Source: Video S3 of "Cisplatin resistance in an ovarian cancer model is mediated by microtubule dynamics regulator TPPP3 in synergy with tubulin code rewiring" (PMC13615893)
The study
The authors purify tubulin from human ovarian cancer cells that are sensitive (1A9) or resistant (1A9CP80) to the drug cisplatin, regrow microtubules from it in flow chambers, and test what cisplatin and the protein TPPP3, a member of the TPPP family of microtubule-associated proteins, do to their dynamics.

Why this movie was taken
It compares conditions in a cell-free assay; no cells are in view. Four panels, left to right: resistant tubulin + 5 µM cisplatin; resistant tubulin + 5 µM cisplatin + 1 µM TPPP3; sensitive tubulin alone; sensitive tubulin + 5 µM cisplatin. Tubulin is at 6 µM, at 30°C. Imaging is label-free interference reflection microscopy: microtubules appear as dark lines on a grey, speckled background. Blue marks the stabilized (GMPCPP) seed from which microtubules can extend; it is an added highlight, not fluorescence. The printed clock runs from 0.00 to 39.84 min over 250 frames, about 9.6 s apart. Scale bars 5 µm.

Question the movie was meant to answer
How do microtubule growth, shrinkage and length compare between the two tubulin sources, with and without cisplatin, and with TPPP3 added?

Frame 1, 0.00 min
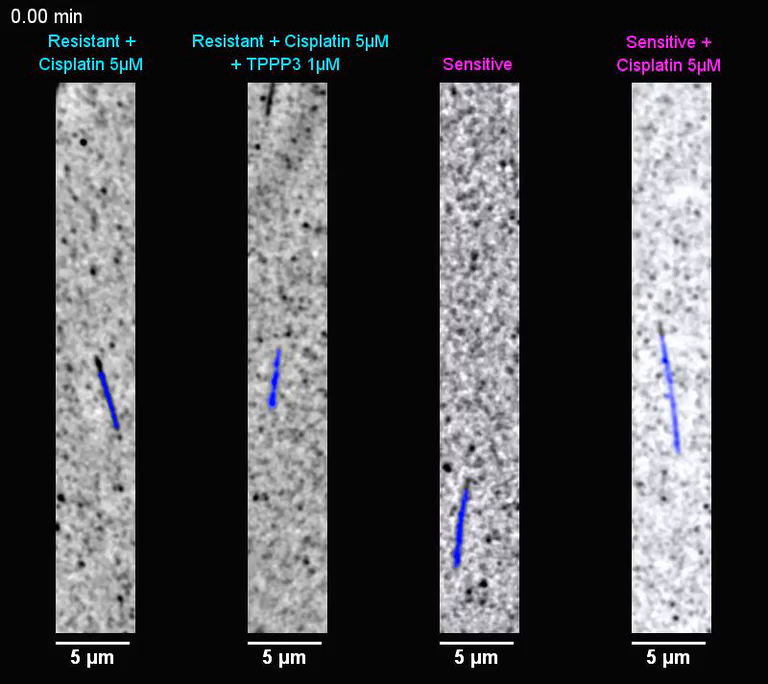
Each GMPCPP seed acts as a template on which free αβ-tubulin from the ovarian cancer cells can assemble. GMPCPP hydrolyses extremely slowly, so the seed lattice persists while the new lattice comes and goes. From other work, GTP-tubulin adds to the ends, faster at the plus end, and hydrolyses its GTP after incorporation. A GTP-rich cap holds the growing tip together; losing it triggers catastrophe and rapid shrinkage, sometimes reversed by rescue. With no cell present, differences should reflect the tubulin itself (isotypes, modifications, any co-purified proteins), cisplatin, or TPPP3, whose relatives bind and bundle microtubules. Cisplatin is best known for damaging DNA, so this assay asks whether it also acts on tubulin directly, and whether TPPP3 changes that.

Assembly has barely begun, or has just been reset by shrinkage. Resistant tubulin with cisplatin already carries an extension of about 1 µm beyond one seed end; both sensitive panels show fainter stubs under 1 µm, and the TPPP3 seed has no clear extension. The extended ends are probably plus ends, though polarity is unmarked. Seeds range from about 4 to 8 µm, so only lattice added beyond them is comparable, and one frame of one microtubule per condition cannot yet reveal rates.

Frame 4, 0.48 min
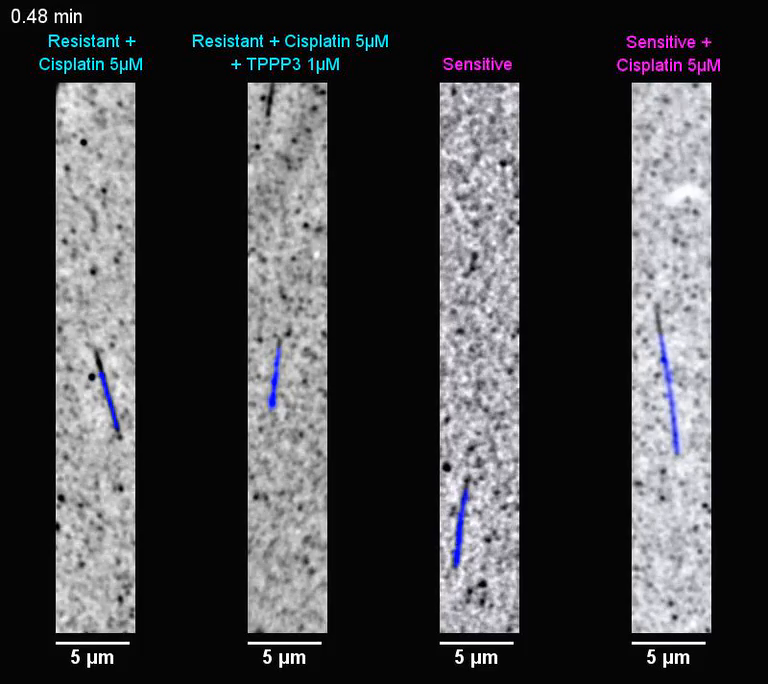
Tubulin addition is outpacing loss most clearly in sensitive tubulin with cisplatin, where the extension lengthens over successive frames from about 0.8 to 2 µm. That is roughly 2 µm/min, or some 60 dimers per second for a standard 13-protofilament lattice, so a GTP cap is probably being replenished at this tip. At 5 µM, cisplatin therefore does not block elongation of this microtubule.

Resistant tubulin with cisplatin adds only about 0.3 µm at its extended end, and a possible short stub at the opposite end is hard to separate from a neighbouring speck. With TPPP3, a faint extension of roughly 0.5 µm now emerges from the previously bare seed end, so TPPP3 has not prevented templated assembly. The sensitive stub without drug shows no clear net growth; its tip may be pausing, or exchanging subunits below what the speckle lets us resolve. Half a minute of single microtubules cannot separate drug effects from chance differences between tips.

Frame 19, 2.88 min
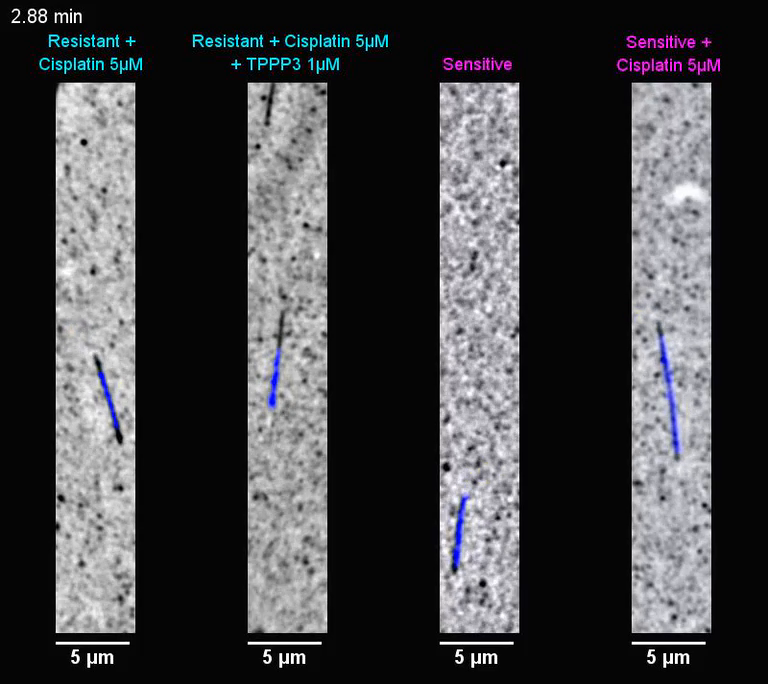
Three of the four growing ends switch from assembly to rapid loss, the behaviour expected when a GTP cap fails. Sensitive tubulin with cisplatin stalls a little above 2 µm, then loses the whole extension between 1.28 and 1.44 min. That is at least 12 µm/min, consistent with protofilaments peeling from an exposed GDP lattice. Loss stops at the GMPCPP seed, which templates about 1 µm of regrowth by 2.88 min. Without drug, the sensitive extension reaches only about 1 µm before collapsing after 2.40 min, so catastrophe does not require cisplatin.

Resistant tubulin with cisplatin extends to about 2.7 µm, is back at its seed by 1.76 min, then regrows about 1 µm; its opposite, probably minus, end now carries a clear stub, supporting the earlier suspicion. An asterisk appears beside each of these three tips shortly before its loss, evidently the authors' catastrophe mark. With TPPP3, the extension lengthens steadily to about 2.6 µm at near 1 µm/min, with no mark and no visible collapse. TPPP3 may be stabilizing this lattice, but one uninterrupted growth phase could be chance.

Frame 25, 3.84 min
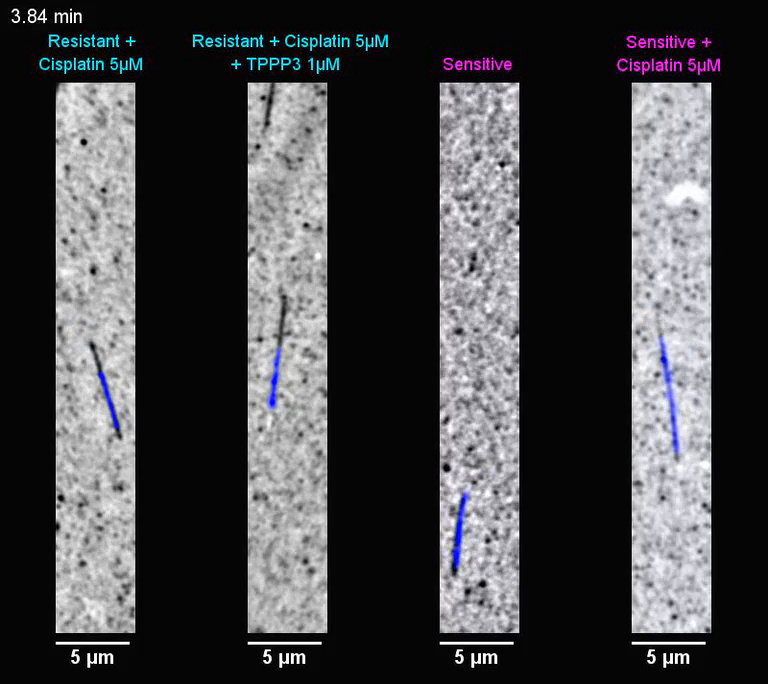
Resistant tubulin is now in net assembly at one end of each seed, at similar rates with and without TPPP3. With cisplatin alone, the leading extension lengthens from about 1.1 to 2.1 µm; with TPPP3 added, it goes from about 2.6 to 3.6 µm. Both rates are near 1 µm/min, so TPPP3 is not clearly speeding elongation here. Its longer extension reflects growth without a visible collapse, which fits catastrophe suppression but remains one microtubule. Without TPPP3, the opposite, probably minus, end loses its stub by about 3.2 min and then partly regrows, so the two ends switch independently.

Sensitive tubulin with cisplatin again grows, from about 1 to nearly 2 µm, and then undergoes a second catastrophe: its tip carries the authors' mark at 3.52 to 3.68 min, and by 3.84 min only a faint trace of the extension remains, probably lattice caught while disassembling. Less than three minutes therefore separate two failures of the same end. Without drug, the sensitive seed shows no clear regrowth at its collapsed end, probably still awaiting productive nucleation.

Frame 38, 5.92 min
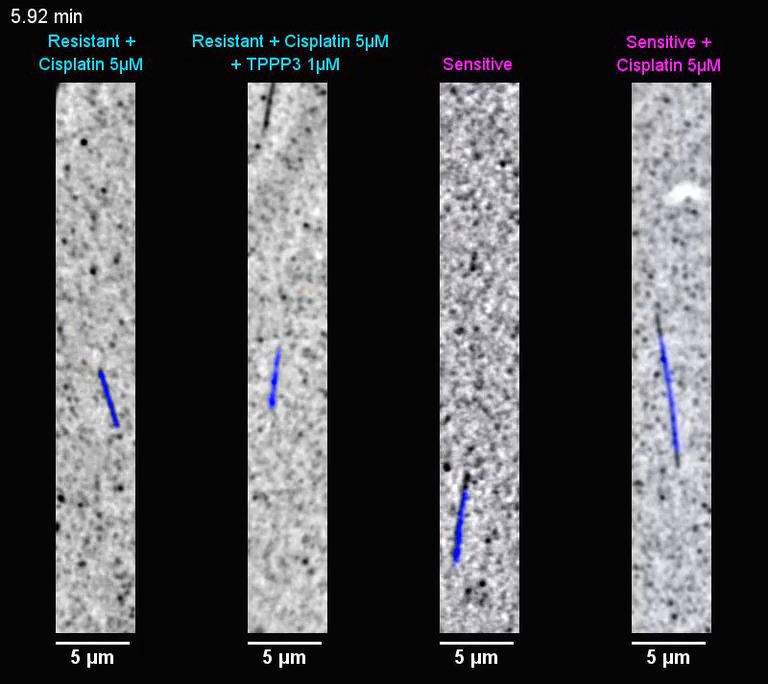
Both resistant-tubulin extensions undergo catastrophe, so TPPP3 does not make this lattice permanent, which weakens the earlier suggestion of catastrophe suppression. With cisplatin alone, the leading end grows at about 1 µm/min to nearly 3 µm, then loses essentially all of it between 4.48 and 4.80 min, at no less than about 9 µm/min. A half-micrometre stub regrows and vanishes by 5.76 min. The opposite end keeps its stub until 5.60 min but is bare by 5.92 min.

With TPPP3, the tip stops advancing near 3.6 µm, where it meets a surface speck, for about a minute; its lattice then disappears between 4.80 and 5.12 min. Its cap probably eroded as addition slowed, and the speck may have hindered addition or hidden a little further growth. The seed end starts extending again within about half a minute, gaining roughly half a micrometre by 5.92 min, so the wait before regrowth is short.

Sensitive tubulin without drug loses a short stub at one end near 4.6 min and adds about 1.2 µm at the other. With cisplatin, the seed is bare at 4.16 min and then regrows about 1.5 µm, with a shorter opposite stub.

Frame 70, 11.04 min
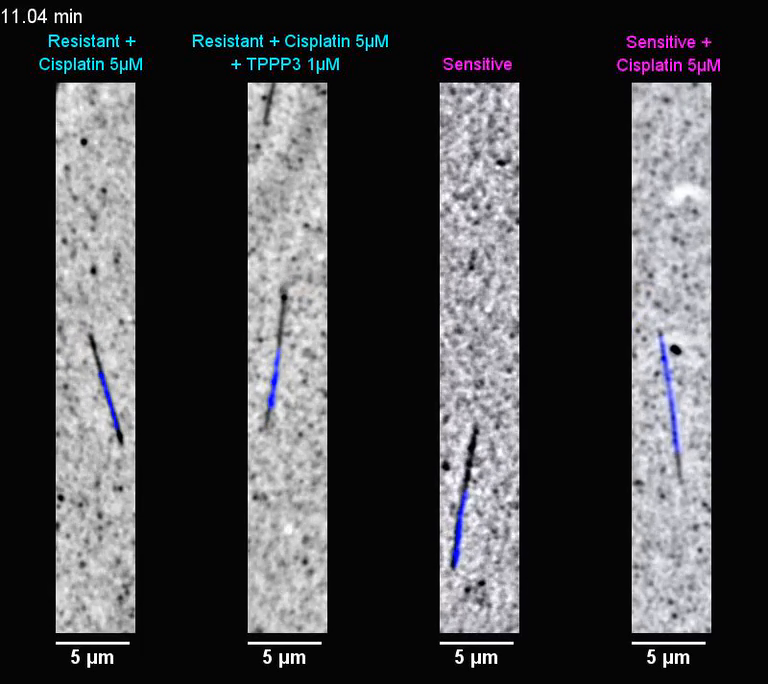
Three of the four leading ends enter their longest sustained growth phase so far, showing that tip history shapes length at least as much as condition. Resistant tubulin with cisplatin loses a regrown stub of just over 1 µm by 7.68 min, then extends to about 2.6 µm at roughly 0.8 µm/min. With TPPP3, the leading end grows at about 1 µm/min, then slows near 4 µm as its tip again reaches the surface speck, which may hinder or visually mask it. Both opposite, probably minus, ends add about 1 µm more slowly. TPPP3 is therefore compatible with repeated cycles; faster regrowth here could be chance.

Drug-free sensitive tubulin extends to over 4 µm, then slows to about 0.3 µm/min, so its earlier short extensions were not a limit of this tubulin. With cisplatin, sensitive lattice reaches about 3.6 µm, its longest yet, and is lost between 8.48 and 8.64 min. That end restarts, but its marked stub of about 0.6 µm fails by 9.76 min, and new growth begins only near 10.7 min. The seed can thus template lattice soon after a collapse without that lattice lasting. The opposite end reaches about 2 µm, again showing that the ends switch independently.

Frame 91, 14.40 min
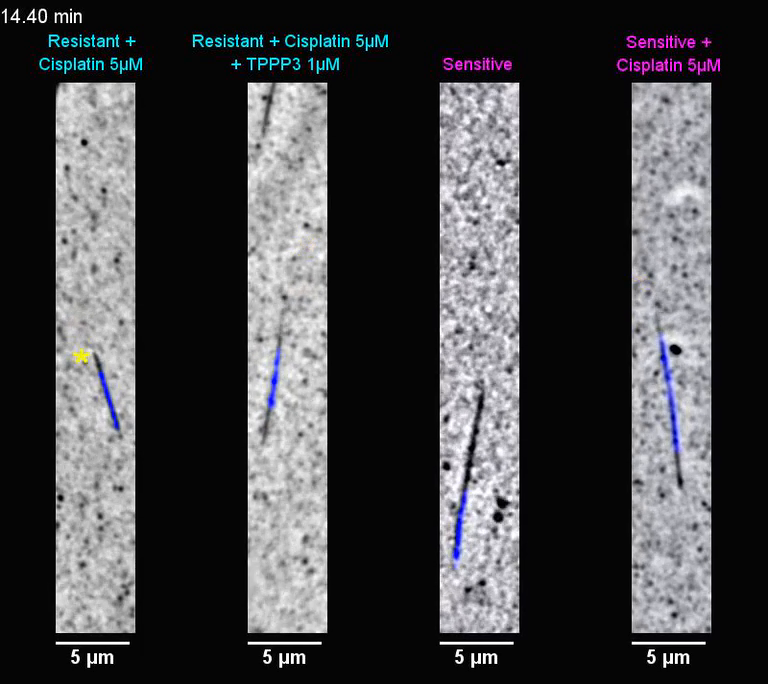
Catastrophe strikes the leading end in all three cisplatin conditions, while drug-free sensitive tubulin keeps assembling at its leading end. Resistant lattice with cisplatin reaches about 3.7 µm, vanishes between 12.32 and 12.64 min, then regrows to roughly 1.2 µm at about 0.7 µm/min; its opposite stub had already gone by 11.52 min.

With TPPP3, the leading end grows past the surface speck, so that speck was not a lasting barrier. It slows above 6 µm, beside a second speck, and keeps its lattice until 14.24 min; by 14.40 min most of it is gone, the faint remainder probably caught mid-collapse. TPPP3 thus permits long growth without preventing catastrophe. The opposite end keeps growing slowly.

Sensitive tubulin with cisplatin regrows to about 3.6 µm, still intact at 14.24 min, and is also a fading remnant by 14.40 min. Without drug, the leading lattice lengthens from about 4.7 to 7.3 µm, so the earlier slowing was temporary. Its opposite, probably minus, end nevertheless loses its stub of about 1 µm between 13.60 and 13.76 min, so that end fails without drug. Cisplatin may shorten growth phases by weakening caps, but one drug-free microtubule could simply be lucky.

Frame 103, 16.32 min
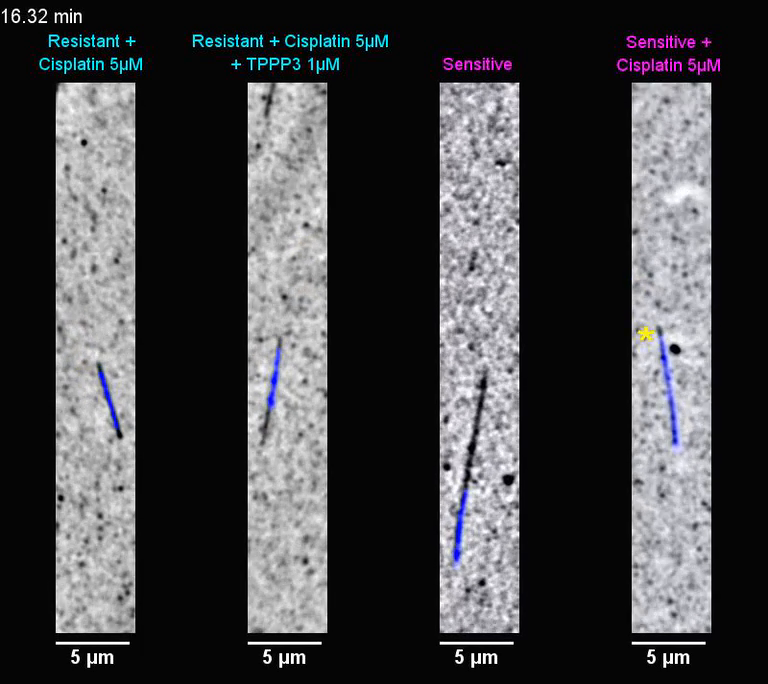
Disassembly finishes at the leading ends of all three cisplatin-treated microtubules, and what regrows stays short, while drug-free sensitive lattice persists. With TPPP3, the faint remainder at 14.40 min is gone by 14.56 min, and by 16.32 min about half a micrometre shows beyond the seed highlight. The opposite extension survives at roughly 2.4 µm. Resistant tubulin without TPPP3 loses its 1.2 µm regrowth by 14.56 min, then grows a further stub of about 0.6 µm that fails near 15.6 min, and is restarting again by 16.32 min. Two failures in little over a minute suggest that its new lattice rarely builds a lasting cap; the opposite end carries a half-micrometre stub.

In sensitive tubulin with cisplatin, the leading end is bare by 14.56 min. Its opposite, probably minus, end holds about 2.5 µm until 15.20 min, then clears by 15.52 min, so slower-growing ends also undergo catastrophe. The leading end restarts only around 15.8 min, probably limited by templated nucleation.

Without drug, the extension keeps creeping, from about 7.3 to just over 8 µm at near 0.45 µm/min. Slow addition is evidently enough to maintain a cap here, as this tip neither stops nor collapses.

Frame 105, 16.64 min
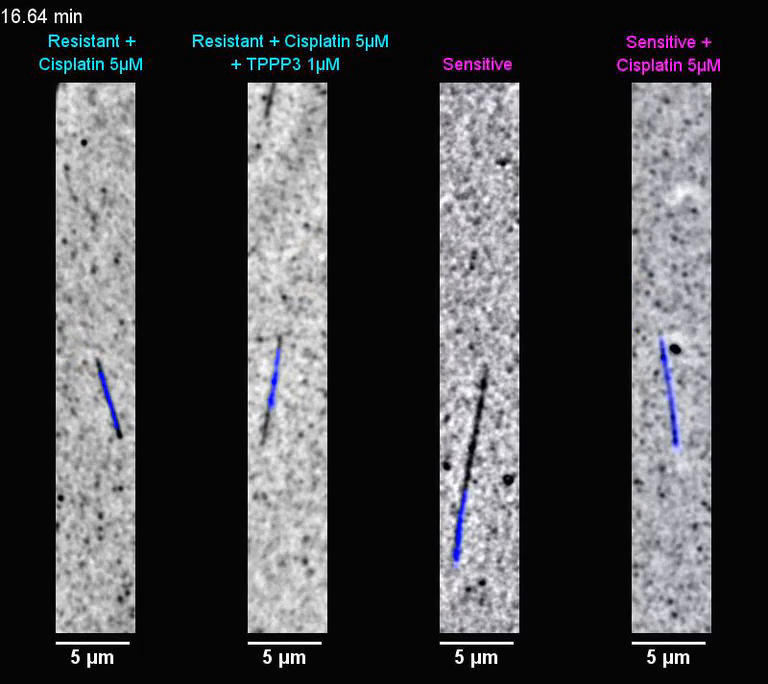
Sensitive tubulin with cisplatin loses its newest growth almost as soon as it forms. The leading end, which restarted around 16 min, still carries a stub of about 0.5 µm at 16.48 min, but at most a faint trace remains by 16.64 min. The seed stays clearly visible, which favours real disassembly over defocus. The nascent lattice probably failed to maintain a stabilizing cap, so restarting on the seed did not guarantee sustained elongation. Cisplatin could contribute, but drug-free sensitive tubulin also lost a short stub earlier, so this event alone cannot assign the cause.

Resistant tubulin with cisplatin appears to add about 0.3 to 0.4 µm at its leading end, consistent with the roughly 1 µm/min seen before. The TPPP3 microtubule shows no clear net change at either end. Drug-free sensitive lattice persists near 8 µm; any tip advance is close to the speckle limit, so its cap still prevents collapse.

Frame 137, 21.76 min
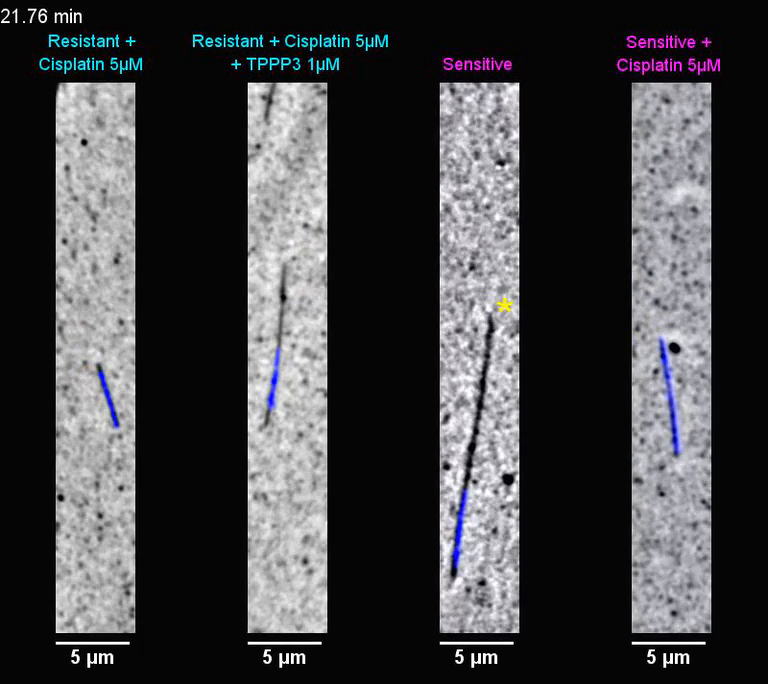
Sustained growth now separates the conditions: drug-free sensitive tubulin and TPPP3-treated resistant tubulin build long lattices, while both cisplatin-only microtubules keep failing as short stubs. The sensitive extension lengthens without interruption from about 8.5 to 12 µm, at roughly 0.5 µm/min until 20 min and near 0.8 µm/min afterwards, so slow addition need not end in catastrophe. The authors' asterisk now marks this tip, but no loss is visible yet.

With TPPP3, the leading end grows from about 0.7 to 5.7 µm, passing the surface speck again. Its opposite, probably minus, end loses most of its 2.4 µm by 17.44 min, then slowly regrows over 1 µm, so TPPP3 does not shield both ends.

Resistant lattice with cisplatin fails four times at its leading end: at about 1.5 µm near 17.7 min, at 0.8 to 0.9 µm near 19.1 and 20.4 min, and as a mere trace near 21 min. Its opposite stub also disappears near 18.5 min. Sensitive lattice with cisplatin also fails four times, at roughly half a micrometre or less near 17.5, 18.5 and 21.7 min and at about 1 µm near 20.5 min. Each seed restarts within about a minute, so growth is not blocked but cut short. This pattern fits cisplatin weakening growing caps and TPPP3 partly offsetting it, but remains four single microtubules.

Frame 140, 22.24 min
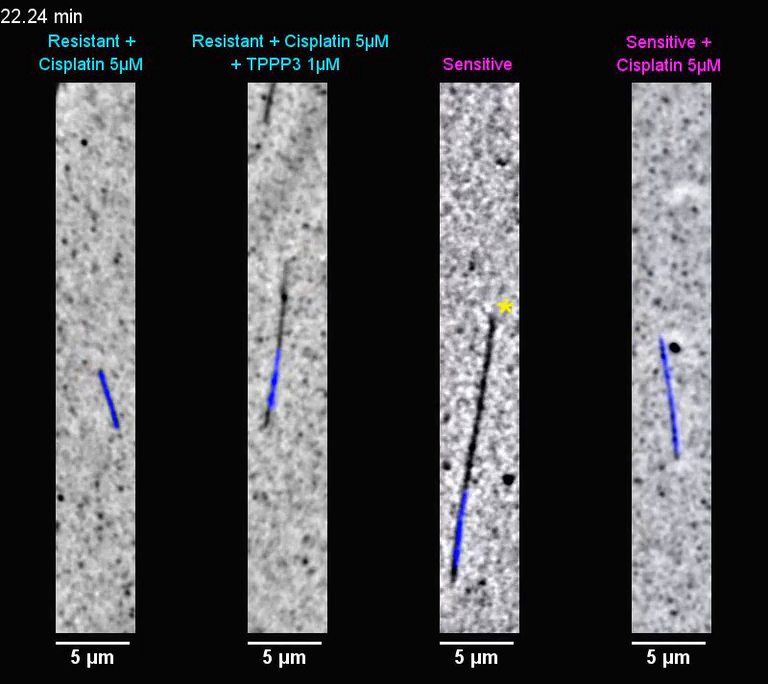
Resistant tubulin with cisplatin loses its new growth again: a stub of about 0.5 µm survives at the leading end until 22.08 min, and the seed is bare by 22.24 min. Such a short extension has little lattice behind its tip, so its cap probably failed soon after assembly restarted. The asterisk beside this end appears shortly before the loss and vanishes with it, supporting the earlier reading that asterisks flag catastrophes.

Drug-free sensitive tubulin carries the same mark but keeps its roughly 12 µm extension. Its tip has stopped advancing after growing at about 1 µm/min, perhaps because its cap is shrinking, though this microtubule has come through a pause before.

With TPPP3, the extension holds near 6 µm and its opposite stub persists, with any gain close to the speckle limit. Sensitive tubulin with cisplatin shows no clear regrowth at either end, consistent with slow or unsuccessful nucleation on its seed.

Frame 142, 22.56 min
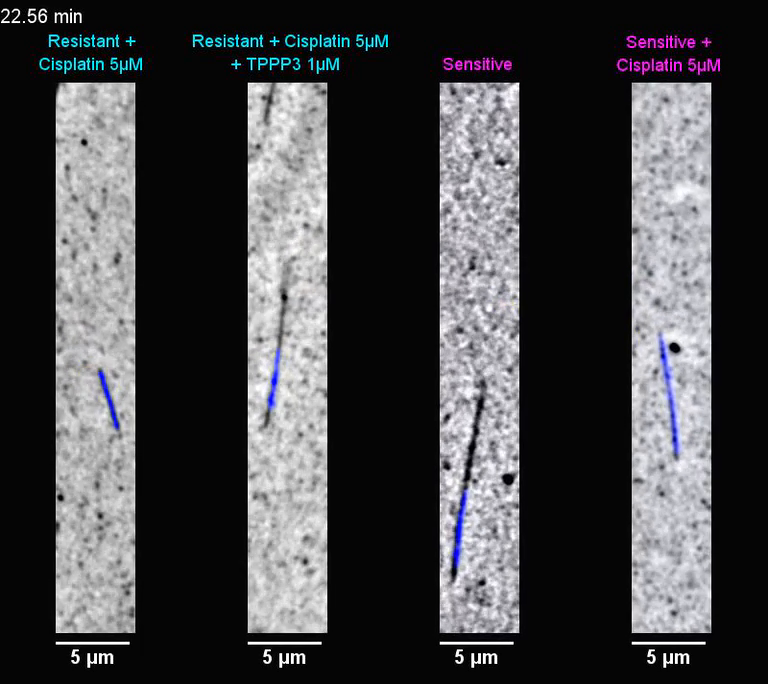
Drug-free sensitive tubulin finally undergoes catastrophe at its long leading end, so its run of growth reflected a delayed failure rather than a permanently stable lattice. The extension falls from about 12 to 7.5 µm in 0.32 min, at least 14 µm/min on average and over ten times faster than it grew. By 22.40 min the outer 2 µm has faded, probably because it was disassembling while that image was collected, and the tip then retreats further. The GTP cap has evidently failed at the stalled tip, letting GDP-rich protofilaments peel away. The short stub at the opposite end survives, so the failure is local to one tip. The asterisk disappears as the loss begins, again fitting a catastrophe mark.

The TPPP3 extension remains near 6 µm; its outer part looks fainter, but not clearly shorter. Both cisplatin-only seeds stay essentially bare, consistent with slow restarting. Cisplatin's possible effect is therefore on how often growth fails, since failure itself needs no drug.

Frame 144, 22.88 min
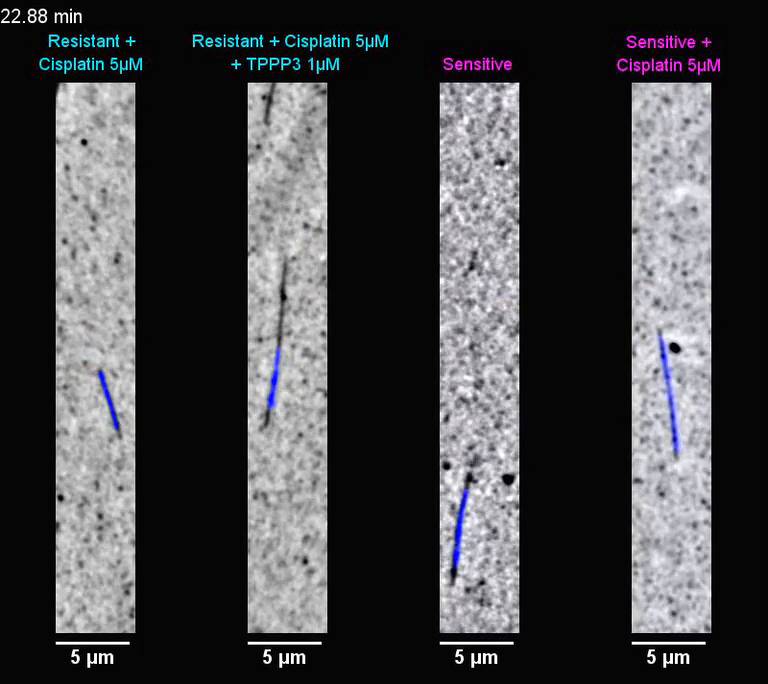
Drug-free sensitive tubulin continues its catastrophe without rescue, and the lattice built over many minutes is nearly all lost. The leading extension shortens from about 7.5 µm to 4.5 and then to just over 1 µm in 0.32 min, close to 19 µm/min, or roughly 500 dimers per second for a standard 13-protofilament lattice. The similar losses in the two steps suggest that protofilaments keep peeling from GDP lattice with no stretch stable enough to stop them. The opposite stub persists, so this remains a one-tip failure. The remnant is too short to show whether loss is still under way.

With TPPP3, the extension stays near 6 µm and its outer part regains contrast. The earlier fading was therefore probably the tip lifting from the glass, which weakens interference contrast, rather than disassembly. Both cisplatin-only seeds remain almost bare; any nascent lattice at their ends is close to the speckle limit.

